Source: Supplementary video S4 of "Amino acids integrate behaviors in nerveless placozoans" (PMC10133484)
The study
The authors film Trichoplax adhaerens (clonal Grell's strain H1), a flat, irregularly shaped marine animal without neurons or muscles that glides on ventral cilia. They track its locomotion and feeding with and without food, and test added amino acids and ATP.

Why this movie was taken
It is part of the description of normal, untreated locomotion without food over long recordings. Animals in artificial seawater are in a small (52 mm) glass Petri dish on a black background, lit from all sides by a thin layer of light and photographed with a macro camera. There is no stain or fluorescent marker; brightness is light from the animals, dish and any debris. Groups of 8-12 animals were usually filmed. The first half shows animals on clean glass, the second half after 12 hours; the dish sits differently in the first and last frames. Stated 10X magnification, 300X time-lapse; photos in the study were 10 or 30 s apart (which applies here is not stated). No clock or scale bar is visible in the frames shown.

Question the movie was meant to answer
How do the animals move over the glass in each of the two periods, and does their movement differ between them?

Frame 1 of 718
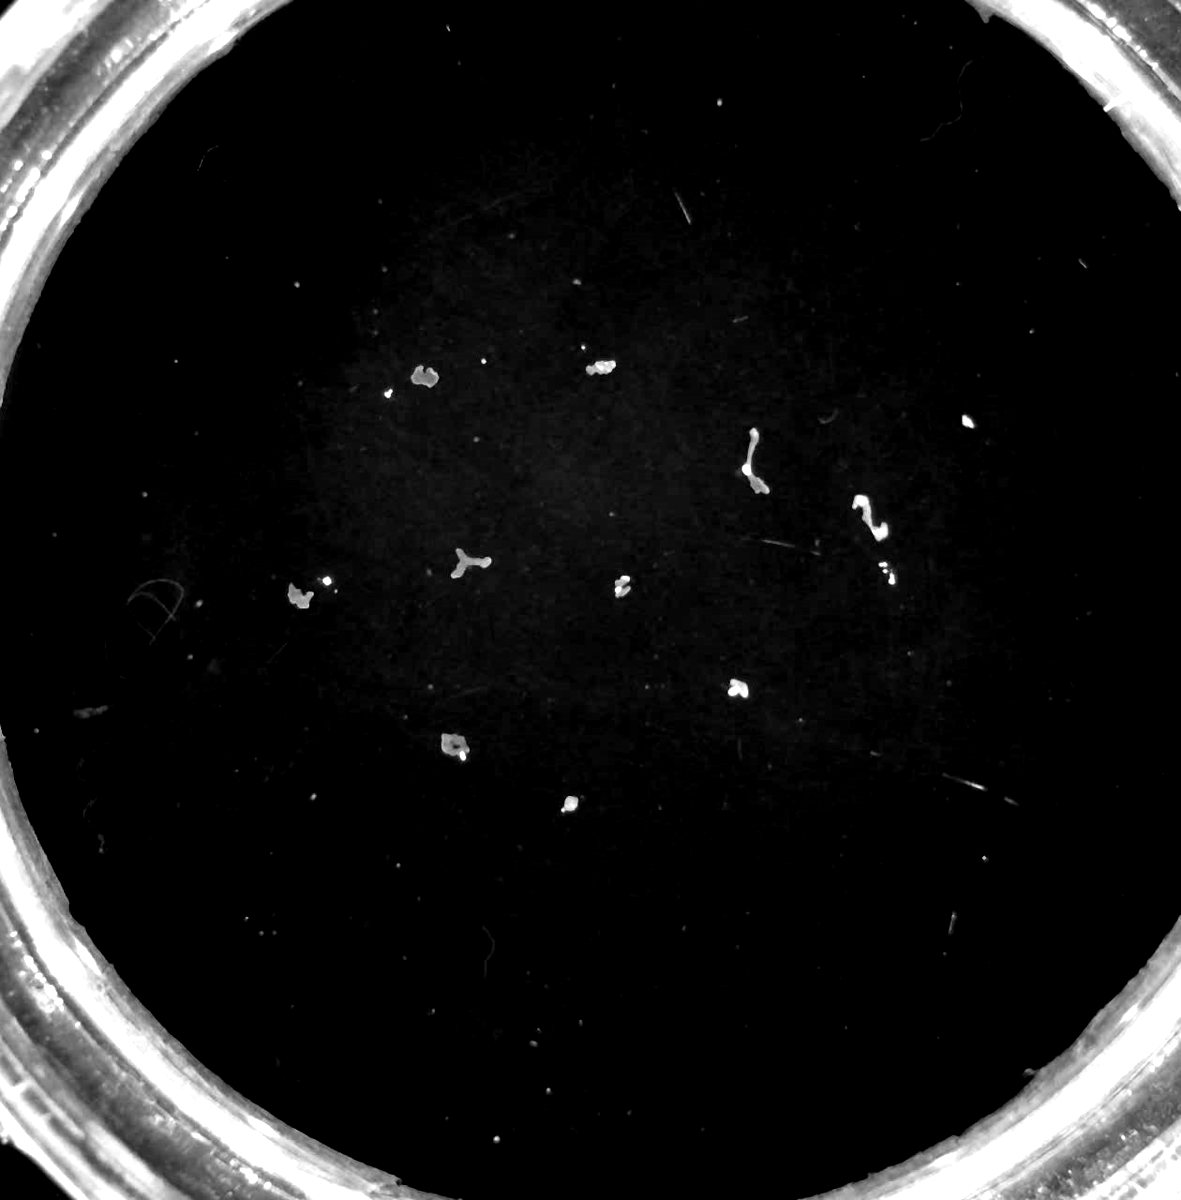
Each Trichoplax is a thin plate of two epithelia enclosing a layer of fiber cells, with no neurons, muscles or fixed head. From other work, each ventral epithelial cell carries a cilium that steps against the substrate, so the plate glides in whichever direction its cilia collectively push. Shape changes come from contractile epithelial cells, probably helped by fiber cells, and from regions of the plate pulling in different directions. Secretory cells release mucus and peptides that can alter ciliary beating, and lipophil cells discharge onto algae during feeding.

The glass here is clean, so the movie probes locomotion without food: how the animals travel now, and whether that changes after 12 hours, when mucus or other secretions might have accumulated and the animals would have fasted longer.

About ten animals lie apart, mostly in the middle of the dish, with no cluster. Their outlines already show how deformable the tissue is: one is three-armed, two are drawn out into long bands, and others are compact or notched. The dimmer animals are probably spread flat on the glass, while the brightest scatter more light, probably because they are folded, thickened or not fully attached, perhaps after transfer. Some small bright specks could be fragments or debris. A single frame cannot yet show gliding speed or direction.

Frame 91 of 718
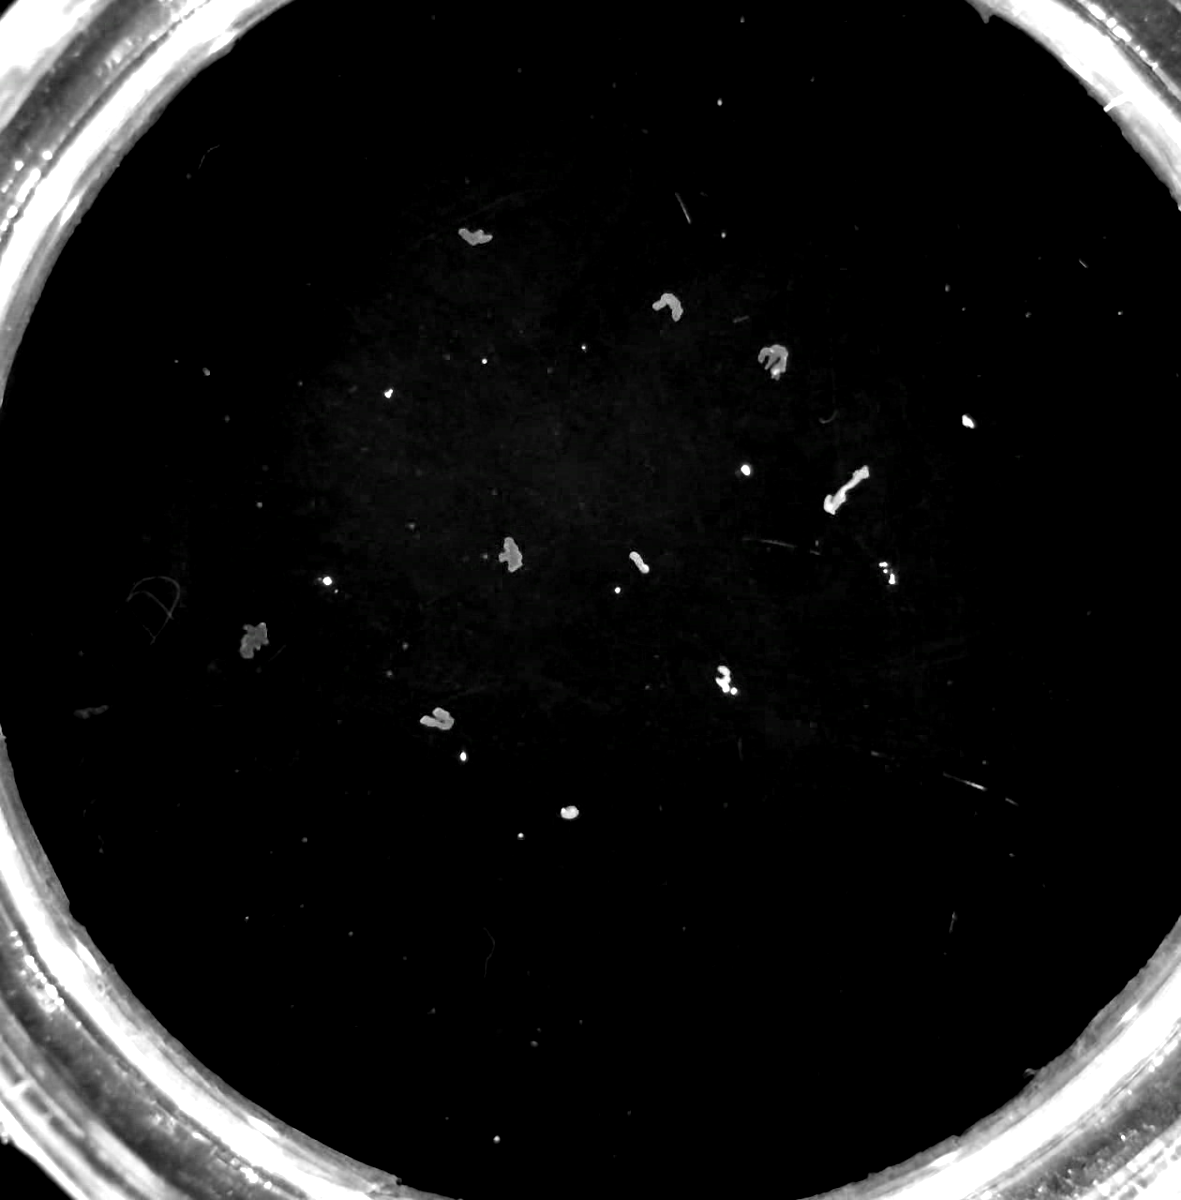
The animals are gliding independently, with each plate remodelling as it travels. The two nearest the upper rim barely shift at first, then move off in the second half of the interval. The long band to their right travels early, curls into a loop and then slows as a broad horseshoe. The leftmost animal heads away from these three, and several others mostly change shape in place, so no shared current or cue explains all the movement.

One compact animal stretches into a thread and shortens again, while the three-armed one draws in and spreads into a wide plate. Such reversible changes probably reflect ciliated regions pulling apart or together, with contractile cells resisting; net travel would then depend on how well those regions agree. No animal divides, and none meet.

Several bright specks stay on the glass as animals move off them. In other work, newly placed Trichoplax fold, take minutes to attach and unfold, and leave a tangled clot of mucus where they first attach (PMC6737977). The specks could be such clots, or debris; the slow start, with only a few animals moving more than two body lengths, would fit recovery from transfer.

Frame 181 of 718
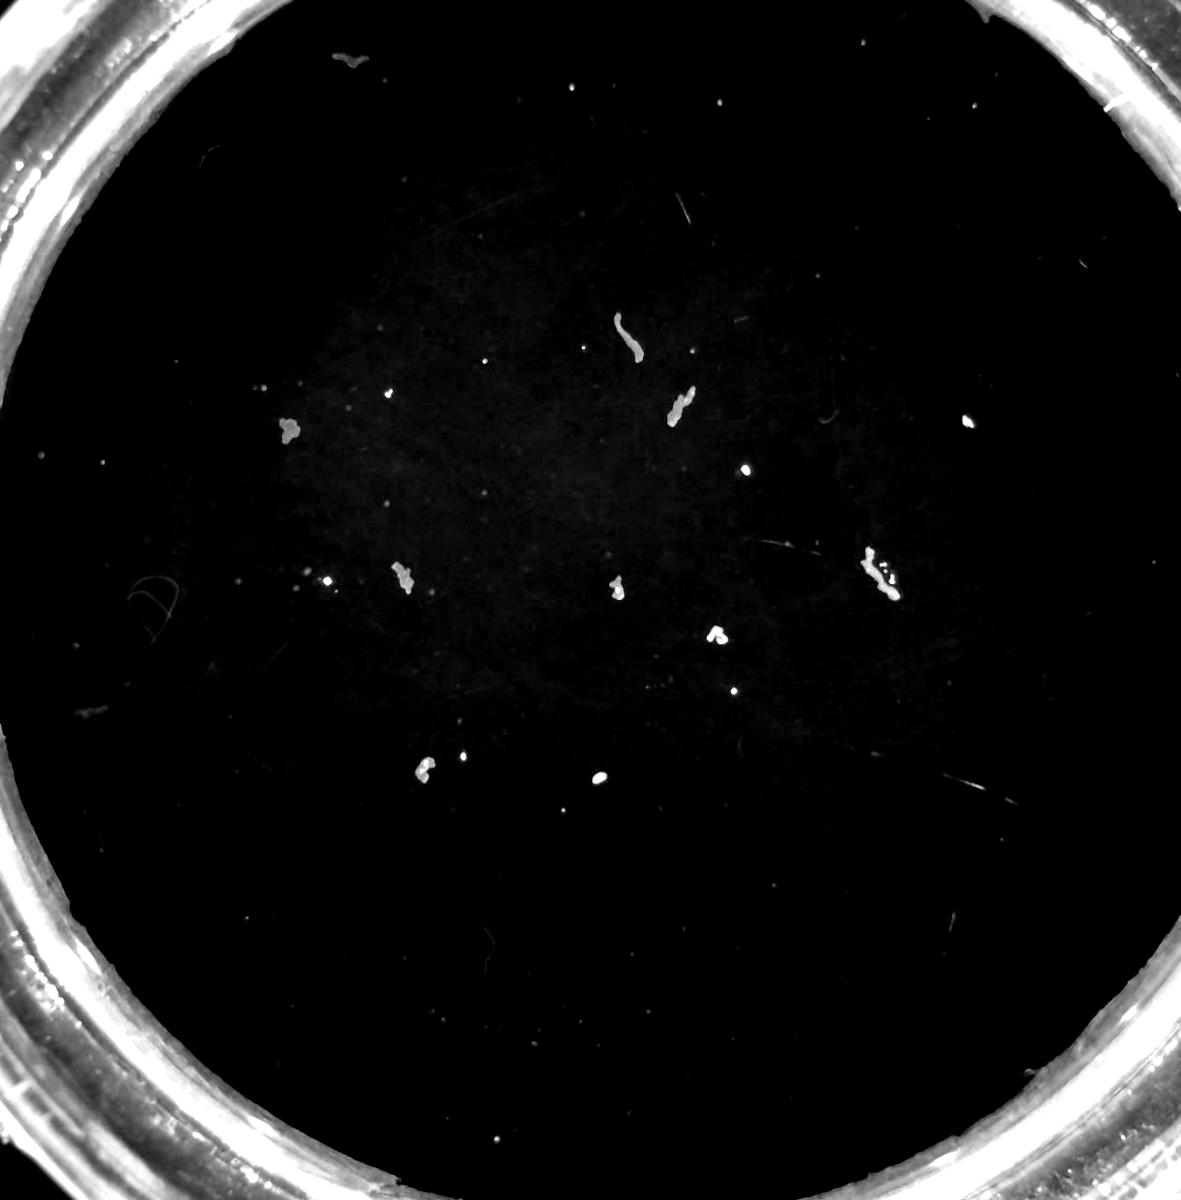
The animals separate into long-distance gliders and ones that mostly remodel in place. Two broad, dim plates travel farthest, five to six body lengths each: one heads steadily for the upper rim, then veers sideways before the wall, while the leftmost climbs the dish at a fairly even pace. Holding a course this long without neurons suggests that most ventral cilia in these plates push the same way, perhaps coordinated mechanically through the epithelium.

The water is moving too: suspended specks stream across the middle of the dish roughly ten times faster than the animals travel. The formerly three-armed plate moves against that stream, so its own attached cilia, rather than the water, must be carrying it.

The brighter, narrower animals gain less ground. One beside a fixed speck stretches into a sinuous thread, zigzags, then gathers into a compact lobed body. If brightness means thickened or lifted tissue, fewer of their cilia may grip the glass, but that is a guess.

Of the upper pair, one doubles back on itself while the other advances towards it; they draw closer without touching. The long band at the side repeatedly folds and extends, ending beside the speck cluster, with no evidence that it feeds there. Ten animals remain, none dividing.

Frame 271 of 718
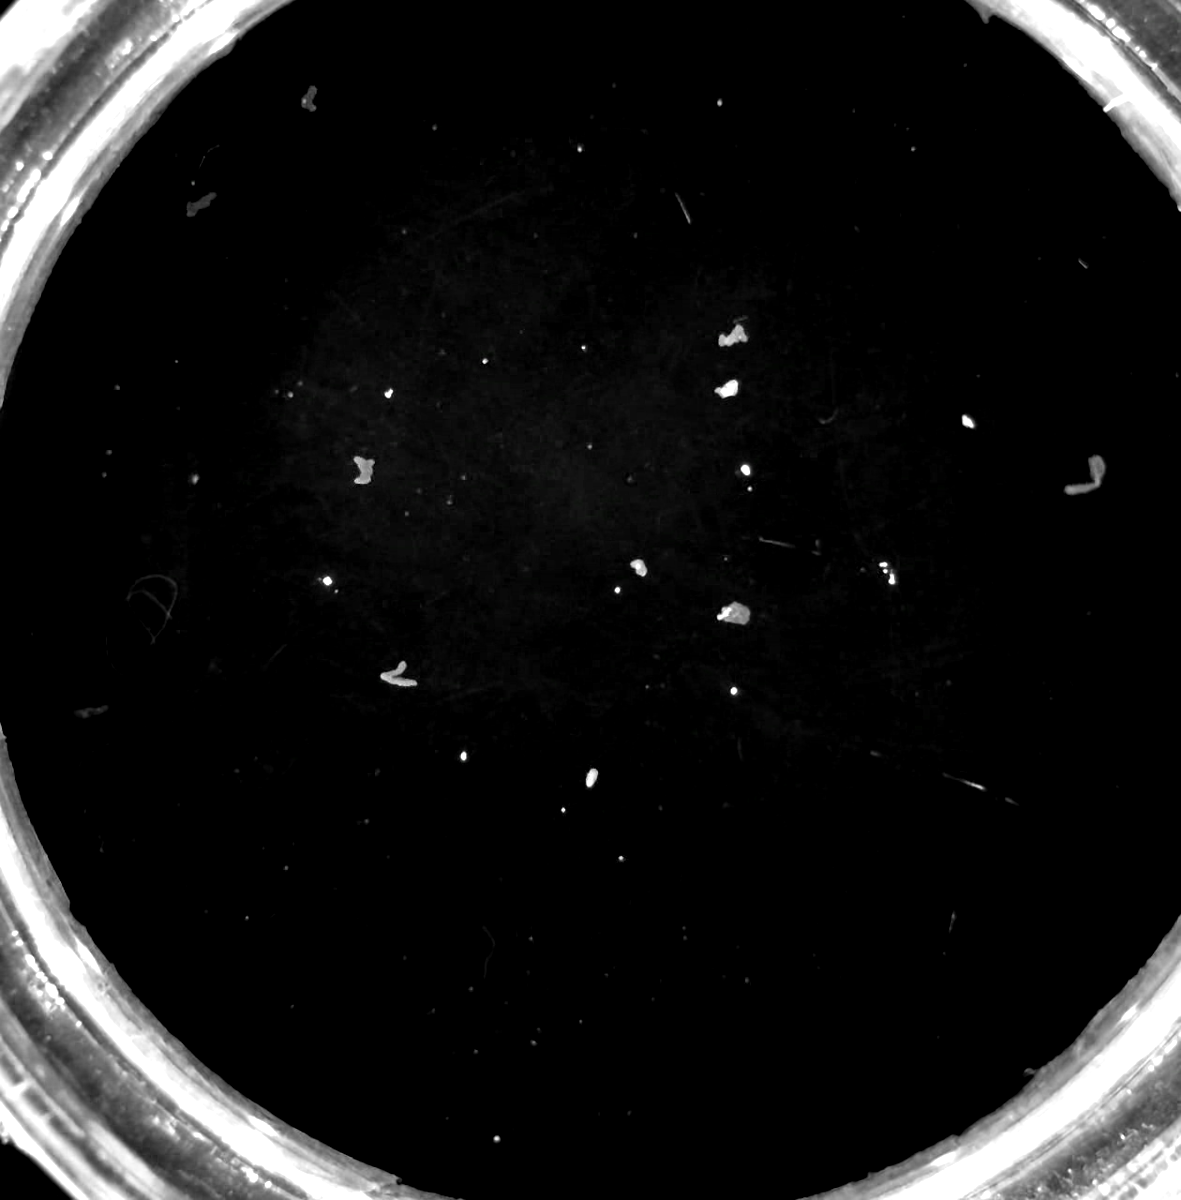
Animals that were mostly remodelling in place now turn into travellers, so the two styles look like states one plate can switch between. The long band curls beside the specks, stretches out with a thinning tail, then pulls the tail in as it glides several body lengths toward the side wall; its leading cilia probably tow the rest. The specks stay behind, apparently uneaten, and another is uncovered as the central animal shifts off it.

The lower-right animal unfolds from a tight ring into a broad, dimmer plate, supporting the idea that brightness reports folding or thickness. The brightest oval animal still barely travels.

Direction is labile too. The animal near the upper rim follows the wall, then reverses along its path, as expected for a body with no fixed front. The left climber veers toward the wall only later. The upper pair nearly touch, drift sideways as neighbours and separate again without fusing; contact cannot be resolved. All ten remain.

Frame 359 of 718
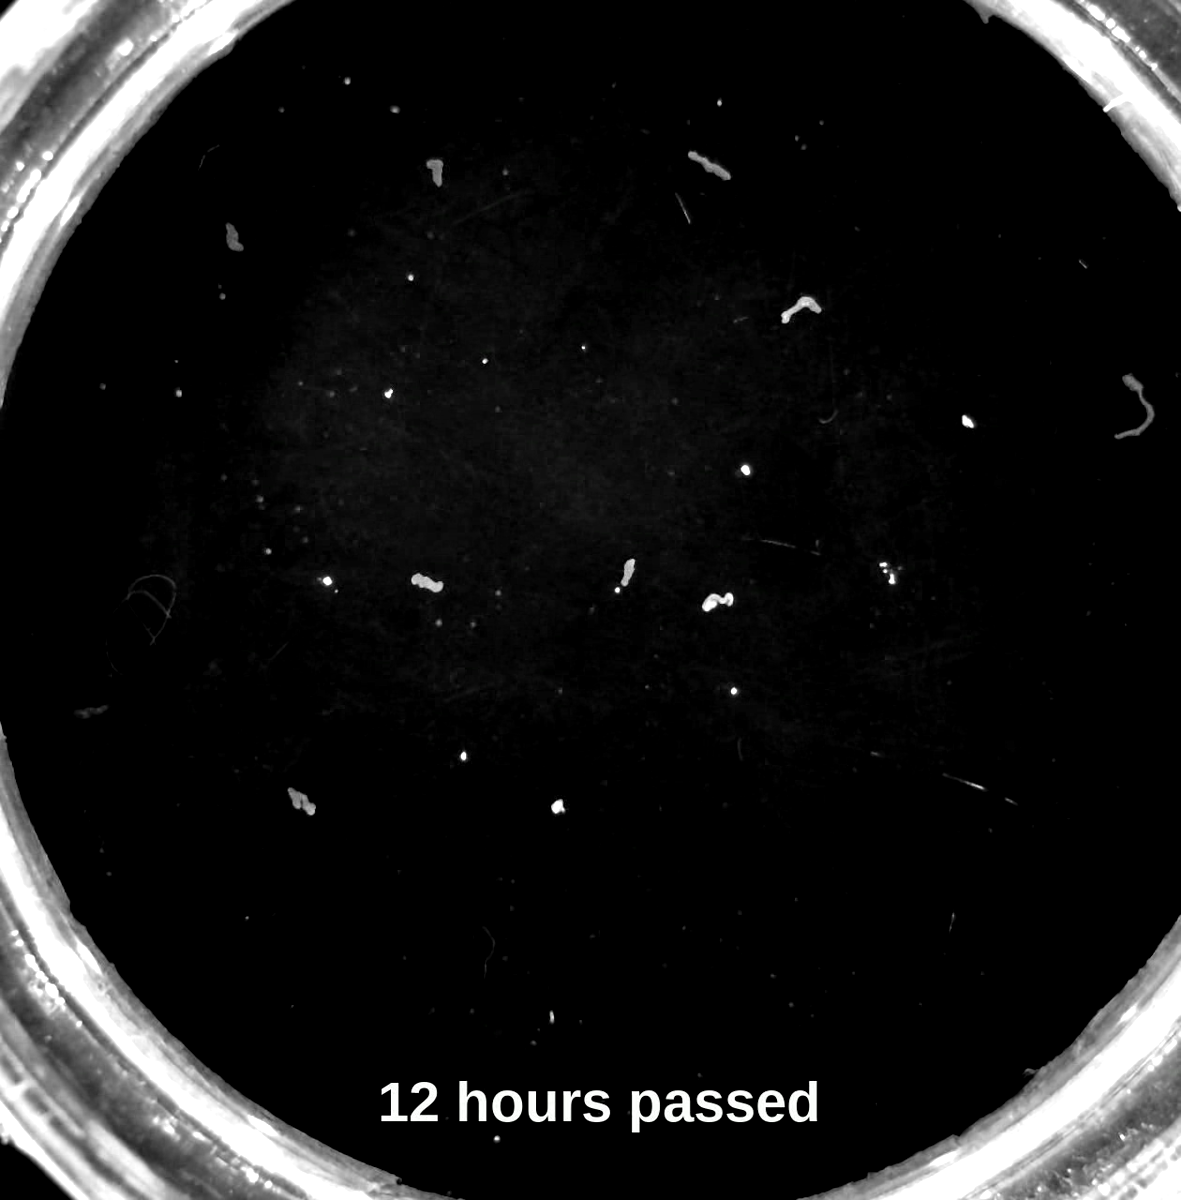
The animals keep gliding as independent, steerable plates, and the caption does not mean 12 hours of change has happened yet: all ten can be followed smoothly into this frame, so it shows the end of the clean-glass period and the baseline for comparison.

Steering stays labile near the wall. The animal by the upper rim follows the wall and then veers inward, and its neighbour approaches the wall and arcs back. The one at the side retreats, then returns while stretching into a thread. The wall therefore neither traps nor consistently repels them. The upper pair part, each heading away on its own course.

The lower-right plate curls, draws out into a bright thread and folds again with little net gain, probably because its ciliated regions pull in conflicting directions. The central animal stays compact and then opens into a dimmer band, again linking brightness to thickness. The oval animal creeps over a speck, with no evidence of feeding.

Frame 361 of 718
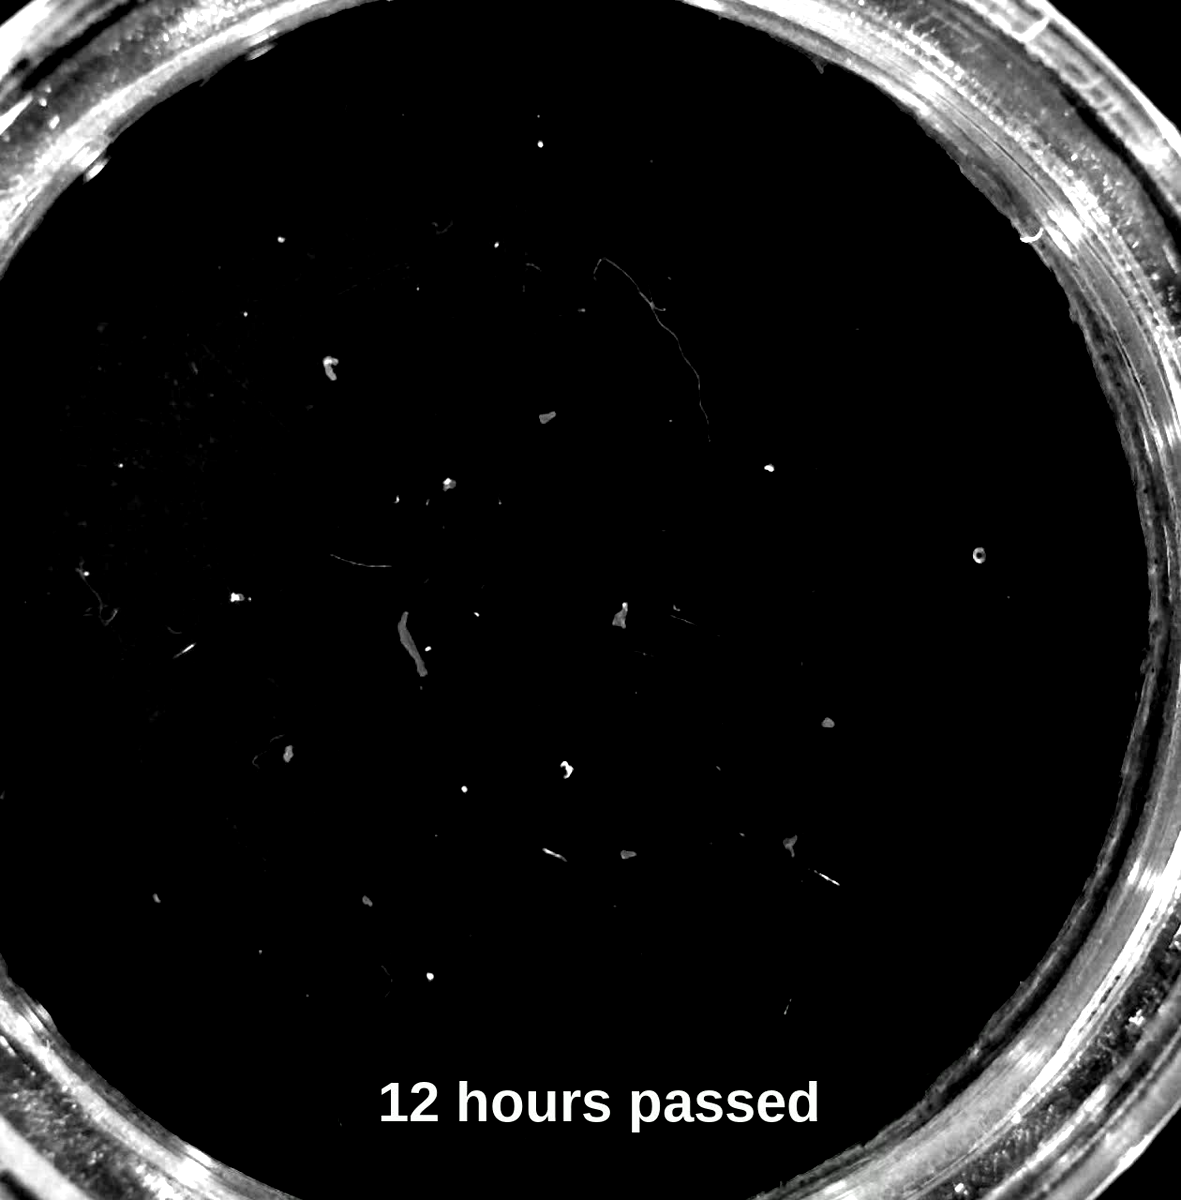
The record jumps between periods here, so the animals' new places and outlines are not the product of movement we saw. This break supports reading the earlier frames as the clean-glass baseline. The dish has been repositioned and its specks and fibres no longer match, so no animal can be followed across the gap, and it is not certain that these are the same individuals.

About fifteen probable animals are scattered, without clustering or lining the wall, against ten before. One remains a broad, dim band, while most look smaller and more compact: the median outline covers well under half its earlier area, although the dish appears only about 4% smaller. The summed area is also lower, roughly two-thirds, so division alone would not account for the change; contraction or loss of tissue without food would be needed as well. Some could have divided during the unseen hours, as Trichoplax does by fission, but other animals may simply be in view. None of these is shown, and the smallest are hard to tell from debris. A ring-shaped object may be debris or a curled animal. Whether mucus or hunger has altered gliding must await the coming frames.

